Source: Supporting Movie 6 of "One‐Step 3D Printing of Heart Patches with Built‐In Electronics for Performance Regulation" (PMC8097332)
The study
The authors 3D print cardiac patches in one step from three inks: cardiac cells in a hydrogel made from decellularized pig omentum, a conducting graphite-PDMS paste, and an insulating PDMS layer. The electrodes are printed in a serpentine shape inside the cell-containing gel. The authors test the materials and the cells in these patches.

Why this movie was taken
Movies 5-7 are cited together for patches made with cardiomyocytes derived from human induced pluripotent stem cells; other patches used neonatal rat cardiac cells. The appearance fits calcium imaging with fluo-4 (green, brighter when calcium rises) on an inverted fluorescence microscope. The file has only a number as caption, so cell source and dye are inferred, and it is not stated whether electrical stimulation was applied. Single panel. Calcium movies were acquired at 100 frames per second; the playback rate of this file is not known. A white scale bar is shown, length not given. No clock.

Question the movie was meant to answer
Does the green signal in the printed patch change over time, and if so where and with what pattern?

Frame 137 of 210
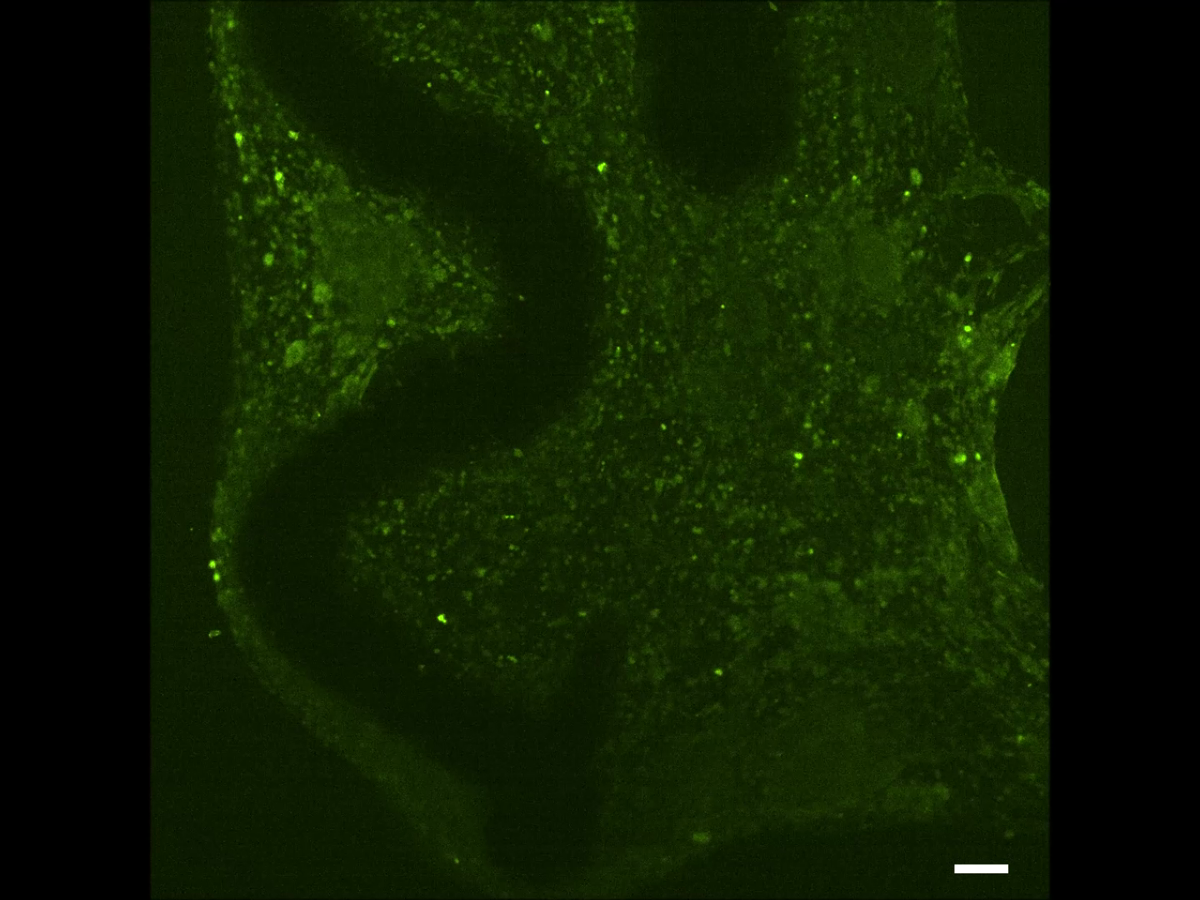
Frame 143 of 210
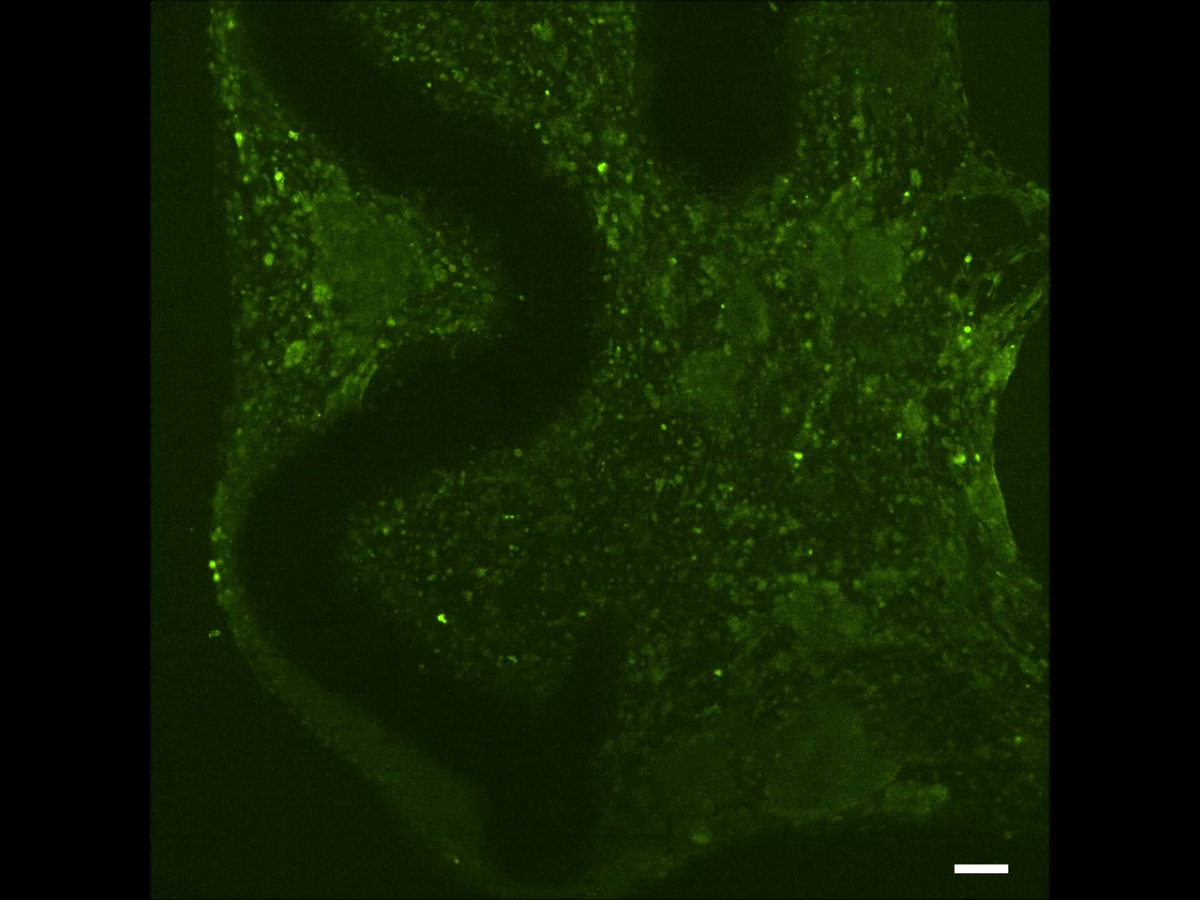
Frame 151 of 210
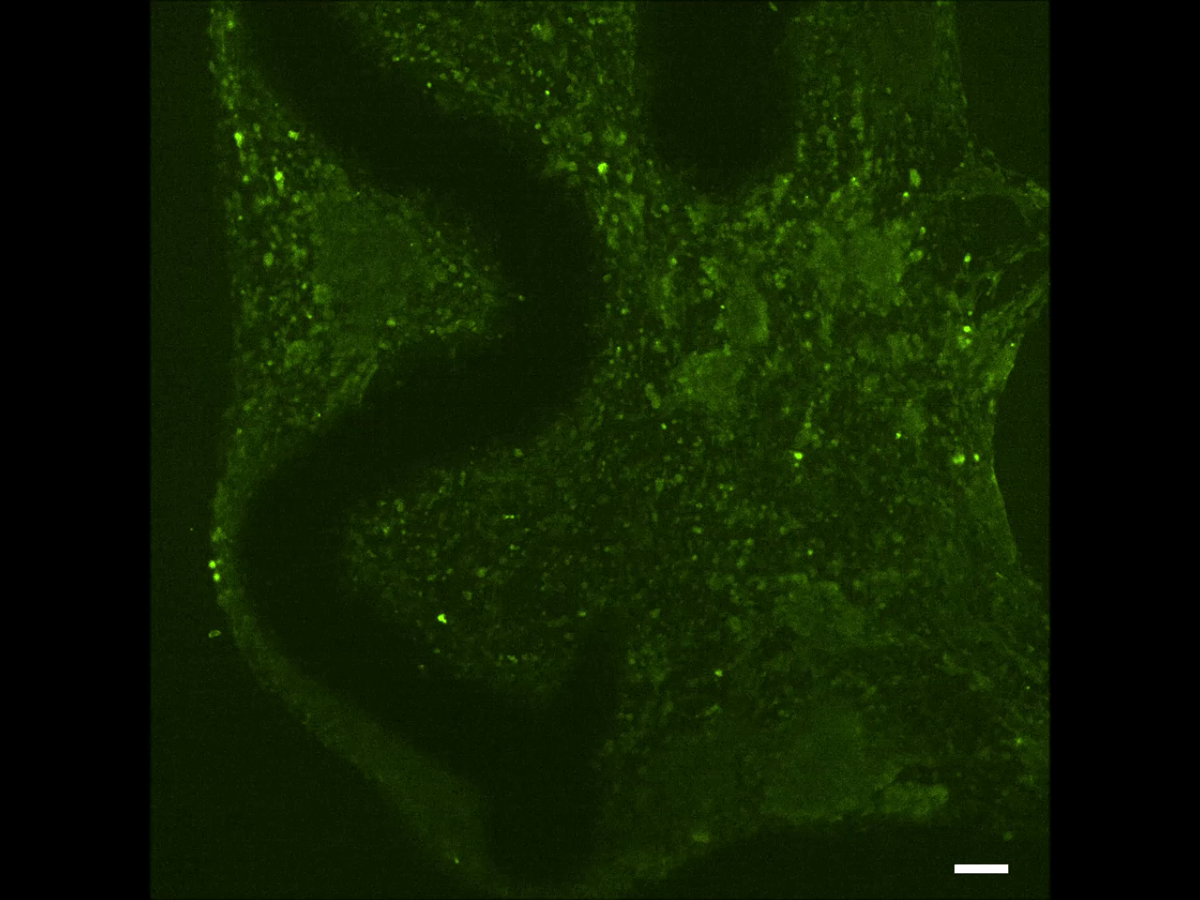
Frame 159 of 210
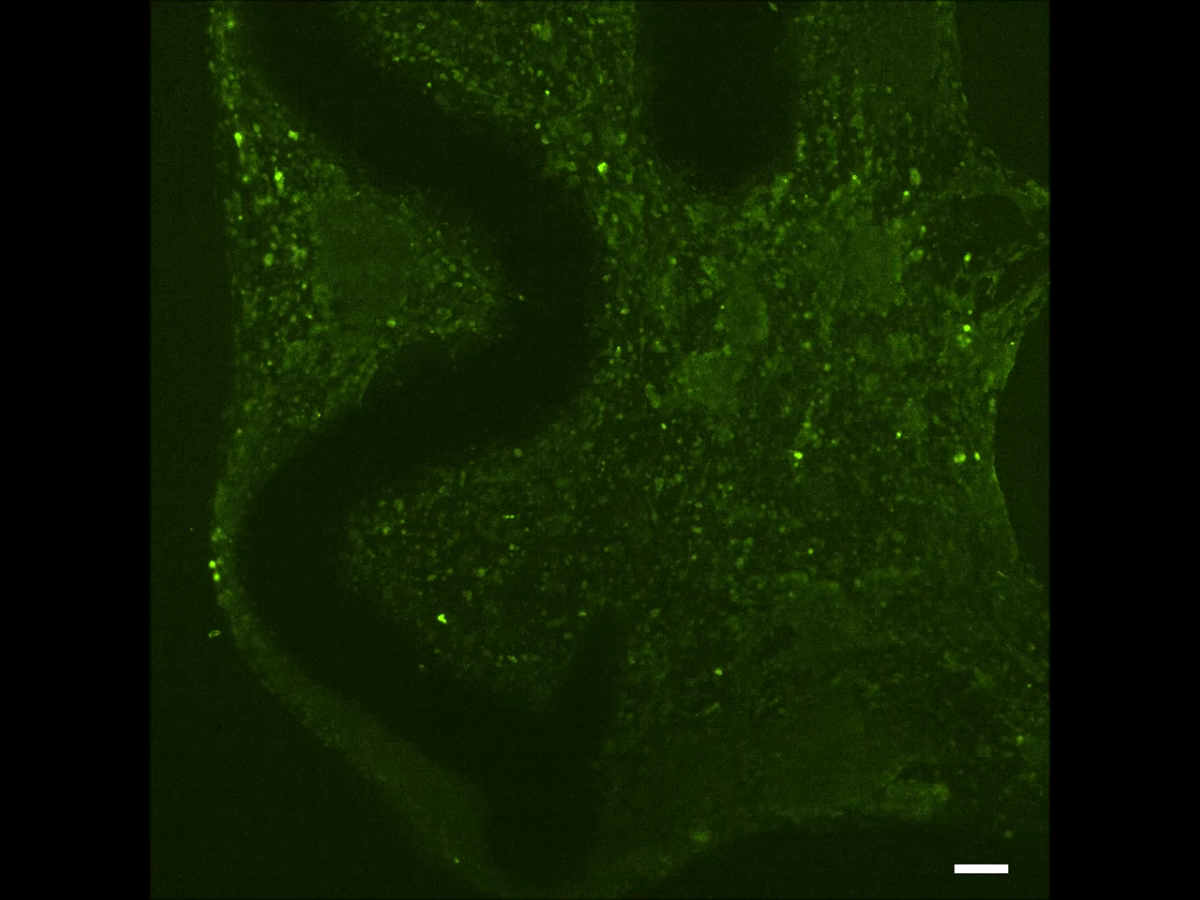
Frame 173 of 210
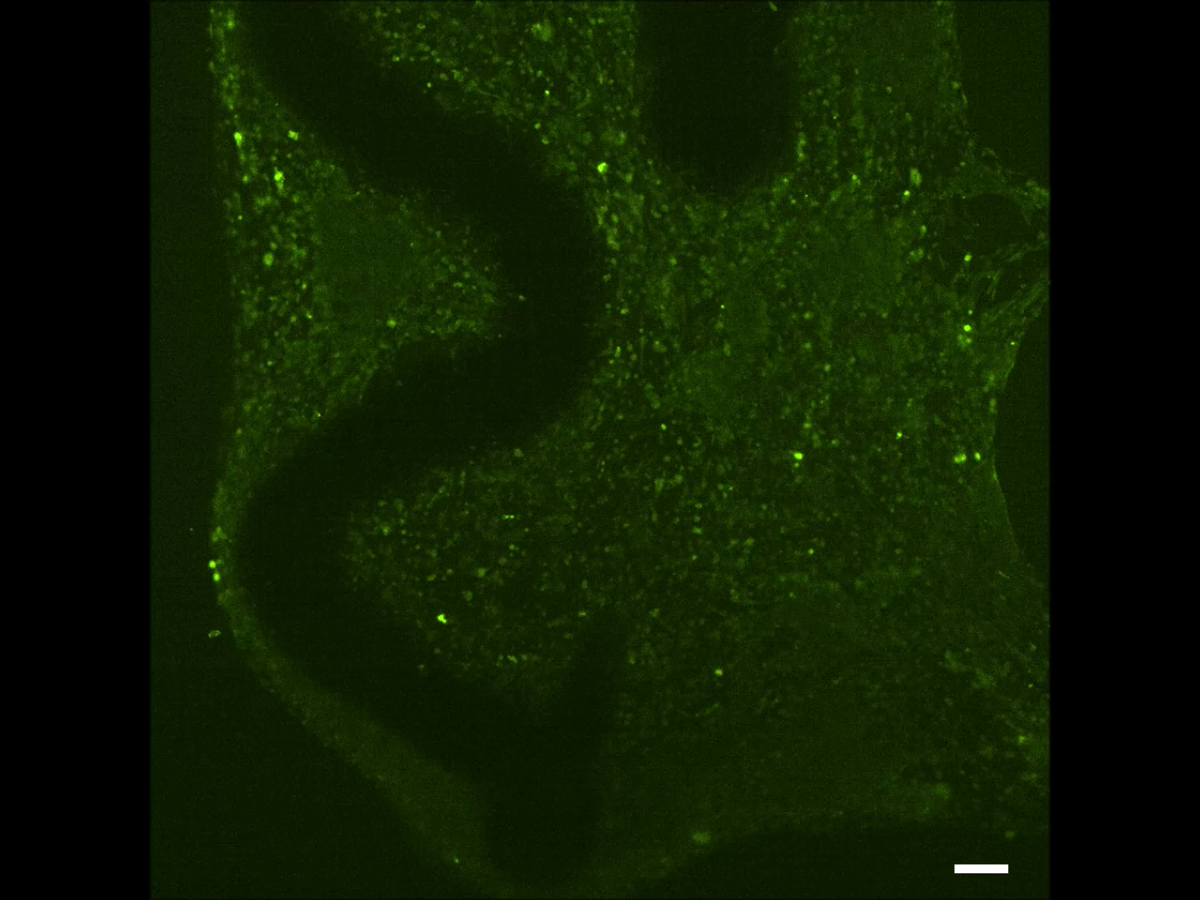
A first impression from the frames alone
A normally silent bridge region lights up on only one beat. In the close-ups, cells in this area become distinct around frames 144-162, but stay dark near 12-19 and 84-96, when both flanks or the centre are active, and near 181-192 when the edge is active. The single firing occurs on the beat in which edge activity precedes central activity by about 10 frames. It could be excitation crossing an intermittently conducting bridge, or a weakly coupled group that needs input from both sides or a long rest. Its onset may follow that of the patches, so it need not have carried the wave to them.

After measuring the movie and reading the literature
A rarely beating heart-cell islet in a printed patch
In one movie of a printed heart patch made from human stem-cell-derived heart cells, one small islet between two repeatedly beating areas lights up with calcium once, while its neighbours beat three and five times, and it lights up after them, so it did not carry that beat between them.

What cannot be shown comes first. There is one islet and one event in one movie, and no connexin, voltage or longer recording. Weak coupling and the cause of the event are therefore inferred.

The event itself is real. A patch of cells about 300 by 150 micrometres, between the upper cluster and the free edge, stays flat for 140 frames, rises at about 141.4, peaks near 152 and decays slowly. It fires on 1 of 5 edge beats and 1 of 3 cluster beats. Neighbouring light does not explain it: the fitted residual is 0.36 levels and the event reaches 19.9. Subtracting the previous beat leaves brightening in the islet and none in the cluster arm to its left.

The bridge reading fails for this beat. The edge starts at 127.7, the cluster at 134.8, the near arm at 135.9, the mid patch at 139.7 and the islet after them all. Left, centre and right of the islet start at 141.7, 141.1 and 141.4, so nothing crosses it from side to side. The edge also led the cluster on beat 1, when the islet was silent.

The patch as a whole is a mosaic of rhythms: about 46 frames at the edge, 61-66 in the cluster, 75-80 in the left patch. Three other sites in Movie 6 fire once. One of them fires once again in Movie 7, a zoom of the same field, while the edge beside it keeps beating. The islet lies outside Movie 7, so its own repeat is untestable.

Supplementary Fig. S7a appears to show the same field rotated, and the islet maps by hand-matched landmarks onto a troponin-I-positive patch, so these are probably cardiomyocytes. The supplement calls the contractions spontaneous.

The best reading is a poorly coupled islet that rarely fires, at about 80%. Whether it fired by itself is open: its centre may start first, but it also follows the nearest cluster cells by 5.5 frames. Its slower decay leaves room for a difference in cell type or health.

The nearest paper opened shows small iPSC-heart-cell islands with their own variable rates; others show trapped clusters and intermittent coupling through fibroblasts. Only this instance is new. The source text read does not mention it, though Fig. S7c shows unequal intervals between areas.

Three rare events at two edge-side sites share a lag of 12.6-14.5 frames after edge onset. That could suit a mechanical trigger, but chance gives about 8% once the choice of events is allowed for.

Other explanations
1. Bridge carrying the wave from edge to cluster: about 3%. The cluster, arm and mid patch all fire before the islet, and no side-to-side front is seen. Refuted for this one beat; other beats cannot be judged.
2. Rare delayed trigger from a flank: about 35%, overlapping the best explanation. For: onset 5.5 frames after the near arm, 13.7 after the edge. A first threshold measure put x 840-860 at 138.1, which looked like approach from the cluster side; after subtracting the aligned earlier beat, the islet's left columns start at 142.3-142.7, so that early value was the arm's own signal. Against: failure on 4 of 5 edge and 2 of 3 cluster beats.
3. Input needed from both sides: about 5%. Both were active on beats 1 and 2 without firing; a precise lead could still matter.
4. Long rest needed: untestable. Silent for at least 140 frames before; silent on the edge beat at 174.6, while still decaying.
5. Scattered light, codec or motion: under 2%.
6. Mechanical trigger by the contracting edge: about 6%.

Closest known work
Nearest, passages read: PMC5363803. hiPSC-cardiomyocyte islands show heterogeneous spontaneous rates, with more variability in small islands. Same: small groups with their own rhythm. Differs: deliberately separated islands, and non-beating ones excluded.
PMC6438583: isolated clusters trapped within the conducting pathway of mixed cultures. Same: cut-off islet. Differs: rat monolayers.
PMC3123623: cardiomyocyte networks joined by fibroblasts lose and regain synchrony. Same: intermittent weak coupling. Differs: on-chip lines.
PMC4452796: lower Cx43 mRNA on PDMS is linked with more activation sites and variable intervals.
PMC8313529: human cardiac spheroids beat independently, then synchronise through mechanical coupling.
PMC6548966: earlier omentum-gel patch reports signal propagation.
All six were opened as keyword passages only. Left as new: only this instance, one islet with one event inside a printed iPSC patch.

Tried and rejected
Scattered light, keyframes, duplicates, saturation: rejected. Wave entering from one side: no gradient; the early left value in a check was the arm's signal. Edge-first order as the special condition: rejected. Islet in Movie 7: outside the view. Single-event maps also flagged small or noisy blobs; the stricter map kept the islet but dropped the (921,461) spot in Movie 6, which was confirmed by direct trace, and listed one 9-pixel blob that I do not count. Mechanical phase-locking: not significant after allowing for choice. The literature allowance ran out, so a closer match may exist.

